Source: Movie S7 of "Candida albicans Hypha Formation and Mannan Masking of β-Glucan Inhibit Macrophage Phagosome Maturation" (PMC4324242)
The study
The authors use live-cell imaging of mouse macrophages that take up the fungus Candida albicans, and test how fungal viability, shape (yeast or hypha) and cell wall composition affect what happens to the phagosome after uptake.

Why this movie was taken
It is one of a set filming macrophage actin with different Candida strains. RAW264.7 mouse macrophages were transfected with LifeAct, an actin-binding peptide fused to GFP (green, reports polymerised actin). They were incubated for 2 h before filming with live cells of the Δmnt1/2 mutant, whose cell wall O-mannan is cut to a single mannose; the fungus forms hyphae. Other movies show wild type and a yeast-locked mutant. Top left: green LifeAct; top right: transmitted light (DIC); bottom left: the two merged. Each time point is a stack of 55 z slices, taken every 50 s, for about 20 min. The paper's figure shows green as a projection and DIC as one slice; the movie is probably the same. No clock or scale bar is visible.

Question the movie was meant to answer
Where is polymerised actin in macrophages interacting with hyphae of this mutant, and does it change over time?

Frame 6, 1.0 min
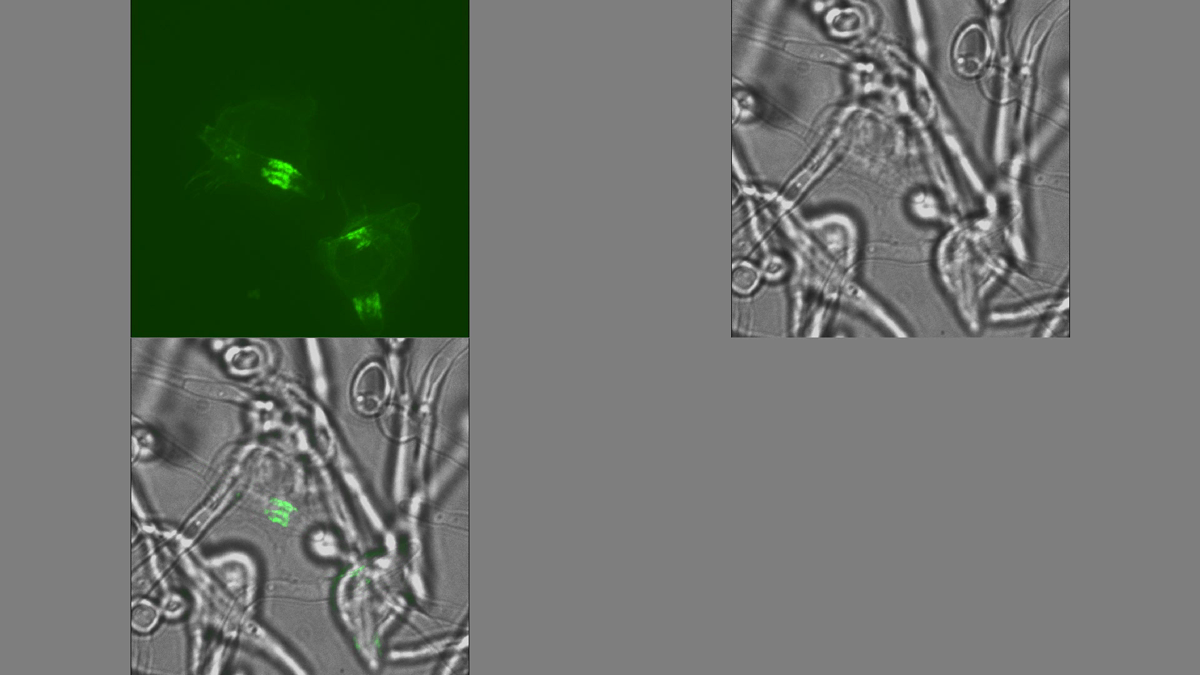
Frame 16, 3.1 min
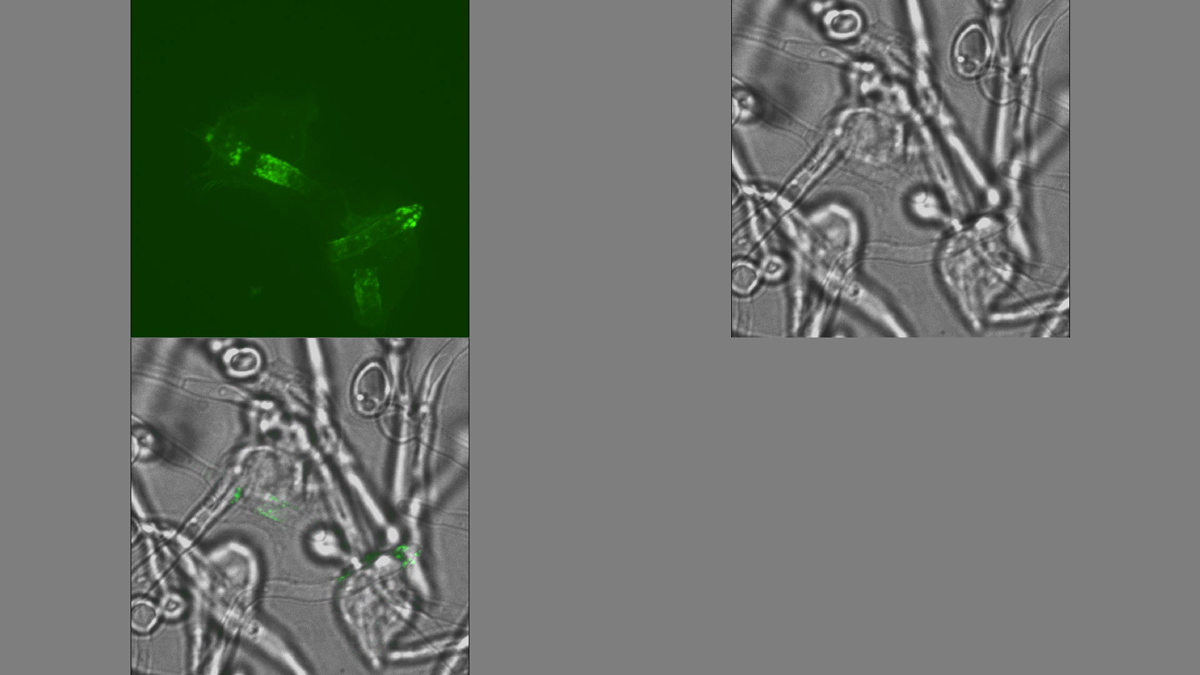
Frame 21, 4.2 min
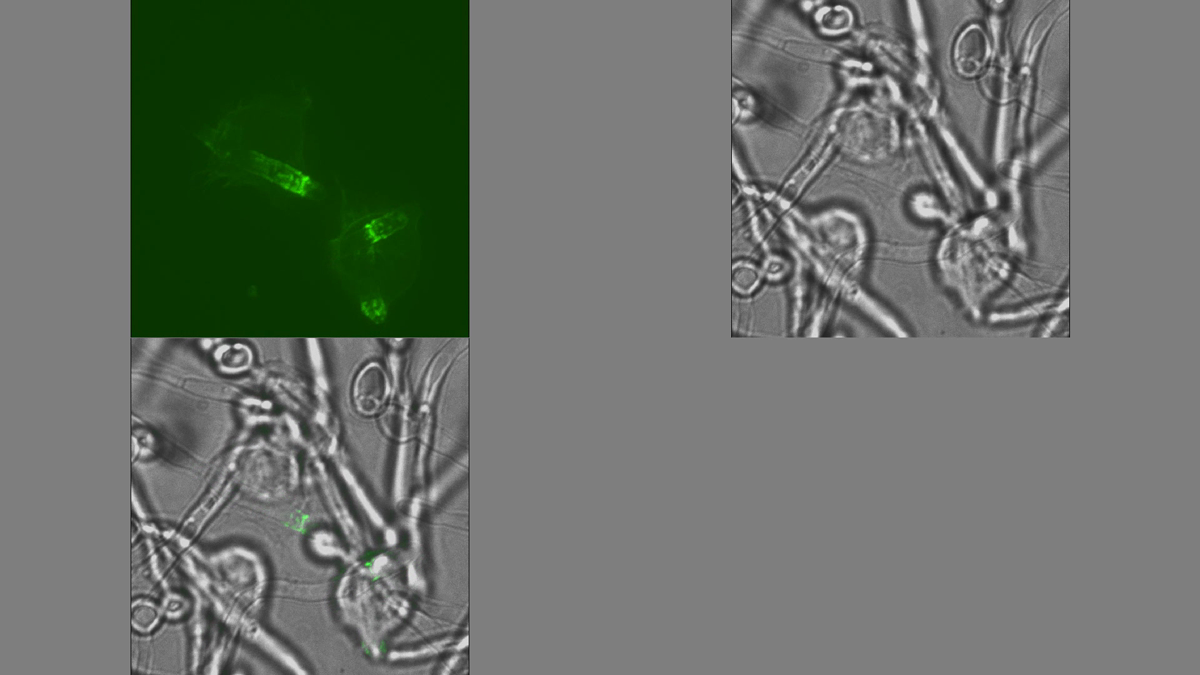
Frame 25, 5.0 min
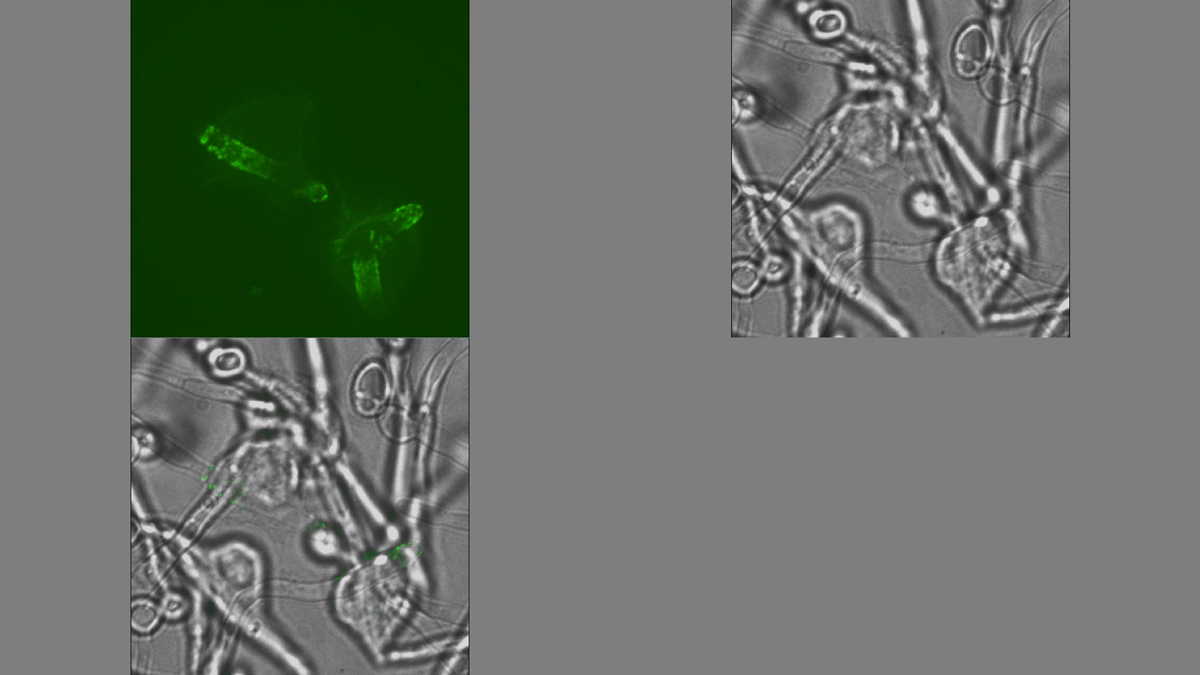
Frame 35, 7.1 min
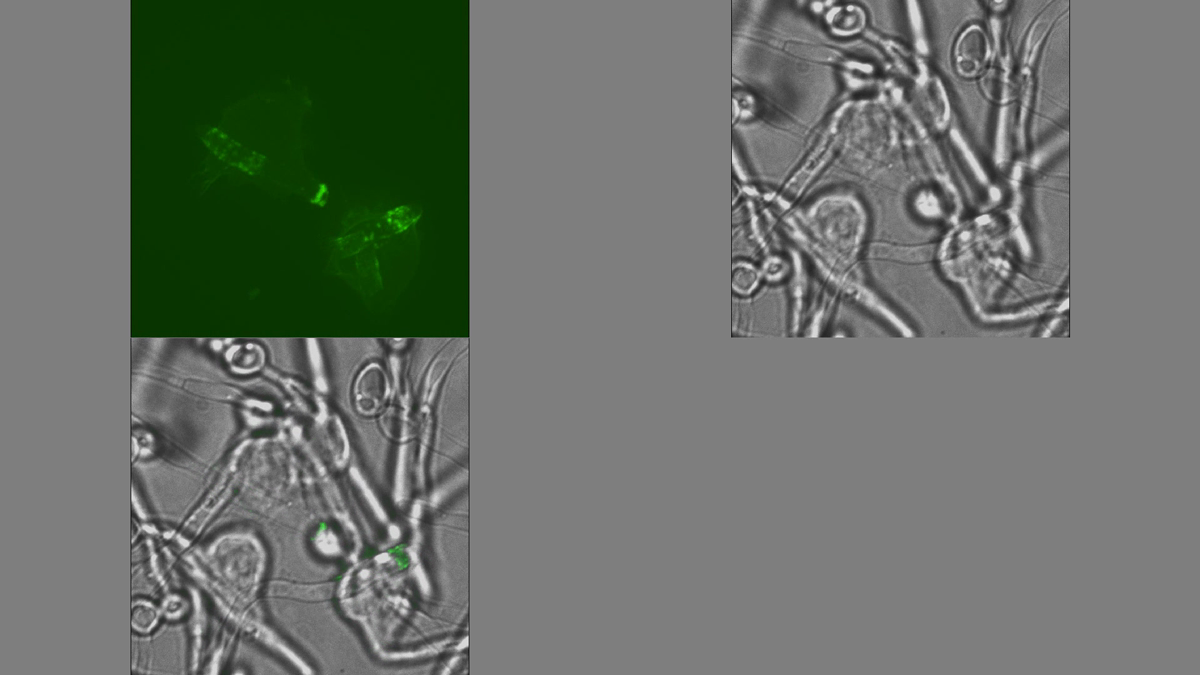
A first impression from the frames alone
Two hypha-associated tubes in one macrophage seem to share one actin cycle. Stack by stack, the two tubes are not independent. Seen: at 3.1, 5.0 and 7.1 min the upper tube's outer end is capped while the deeper tube carries a sleeve (faint at 7.1). At 4.2 and 6.2 min the upper tube has its midway band while the tapered tip is capped. After a gap the pairing seems to return as a roughly three-step order: midway upper band with a faint tip (11.2, 14.2, 17.1), then signal in the deeper tube, usually with the outer cap (12.5, 15.4, 18.1-19.2), then the tip cap (13.1, 16.0, 20.0). This revises my notes, which called the tubes out of phase and said the switching had lapsed. Inference: either one wave starts near where the tubes meet and runs outward along both, or a cell-wide excitable signal (receptor, phosphoinositide or Rho-GTPase pulse) paces separate phagocytic sites. Weak points: 50 s sampling, one cell, some caps dim, and the states were sorted by eye.

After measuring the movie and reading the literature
Two actin tubes seem to change in step
In one macrophage holding two stretches of fungal hypha, the actin bands on both were in the paired positions in 17 of 21 slow snapshots, but the pairing found early was not significant when tested on the later half, so a shared cycle is possible and not shown.

The decisive tests cannot be run on this movie: a second macrophage with two hyphae, sampling of a few seconds, single planes and a signalling sensor. The best available substitute, defining the pairing on stacks 1-9 and testing it on 10-21, kept the sign but was not significant (r=-0.42, one-sided p=0.09).

A macrophage that swallows part of a long hypha wraps it in a tubular phagosome. In Movie S7 the lower macrophage has two, and the first reader proposed that their actin bands share one cycle. The movie contains 21 independent stacks repeated to fill 101 frames. Drift and saturation are negligible, but fluorescence halves.

The pairing is visible. When the upper tube has its outer cap, the deeper tube usually has a sleeve; in s2, s5 and s7 the upper tube has its middle band while the deep tip is capped. It holds in 17 of 21 stacks, 8 of 9 early and 9 of 12 late. The correlation is -0.61 and survives most parameter choices.

Other measurements disagree. Band centroids show nothing, and no single intensity pair is significant. The late 'middle band with faint tip' rests on two barely visible tips; without them it is 3 of 5. The deep tube also correlates at 0.39 with the other macrophage's tube, so the control is not clean. Independent simulated rhythms match this well in 10-37% of runs if regular, but 2-5% if as irregular as the upper bands.

A shared outward wave has some support: outward bands lie at similar distances from the tubes' crossing, 6-8 px apart against 15-16 shuffled. But distances hardly covary, and the strictest threshold gives p=0.07. The crossing may be only overlap in projection. Cell-wide pacing is untested.

Wild-type tubes in S6 persist without alternating; yeast-locked cells in S8 have none. Neither tests the claim.

The paper reports rapidly changing, peristaltic cuffs but no phase between tubes; Fig. 5B shows three stills of this field, Fig. 6 fixed cells. Repeated phagosome flashes, macrophage actin waves and loosely phase-correlated oscillators in one Dictyostelium cell are known. What would be new is only a phase relation between two tubular phagosomes. In this one cell I judge coupling about as likely as coincidence.

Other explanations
1. Independent rhythms near the sampling limit, aligned by chance or aliased, about 45%. For: checks simulations and held-out p=0.09. Against: 9 of 12 late stacks still fit; irregular rhythms match in only 2-5% of runs.
2. One wave from a shared origin, about 25%. For: matched distances. Against: weak graded relation; the crossing may be only projection overlap at different depths.
3. Cell-wide pacing, about 15%. For: separate sites change together. Against: no signalling sensor, so untested. The two cells' total LifeAct r=0.95 is a shared decline, probably bleaching.
4. Competition for one actin pool, about 5%, also a coupling. For: changes in totals r -0.33 to -0.54. Against: raw totals r 0.02-0.20.
5. Other, about 10%: scan-time effects (55 slices per stack are not simultaneous, altering phase), or a shared imaging factor, for which the deep tube's r=0.39 with the other cell is a warning. Drift, saturation and splicing are excluded.
6. One bent or branched hypha rather than two: not resolved in DIC; would favour a shared wave.

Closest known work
Nearest in object: PMC4324242 (opened), same movie; peristaltic, rapidly changing cuffs, no between-tube phase.
Nearest in principle: PMC4758609 (opened passages), actin oscillators in one wild-type Dictyostelium cell are loosely phase-correlated; not phagosomes. PMC12111861 (opened passages), review: macrophage frustrated-phagocytosis actin waves, period 166 s, 2.4 um/min, and Dictyostelium waves coupled between two surfaces (2-5 min); not tubular phagosomes.
PMC2920849 (opened passages): repeated actin flashes on Cryptococcus phagosomes, median three in 18 h; no between-phagosome phase in passages read.
PMC8053999 (opened passages): dynamic actin rings on hyphae, no phase. PMC5897098, PMC3694848, PMC10581180 (opened passages): cuffs or rings on Candida hyphae, no cycling in passages read.
Left as new: only the possible phase relation between two tubular phagosomes in one cell.

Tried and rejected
Held-out late half: right sign, not significant (p=0.09). Centroids: null. Single raw intensities: none significant. Graded wave-distance relation: weak. Shared actin pool: inconsistent. Between-cell control: clean for the upper tube, not for the deep one. Drift, saturation, splicing: rejected. Total actin as a clock: only a shared decline. A third spot cluster (s1, s3) was too intermittent to score. Cannot be run here: a second cell with two hyphae, faster sampling, single z planes, signalling sensors.

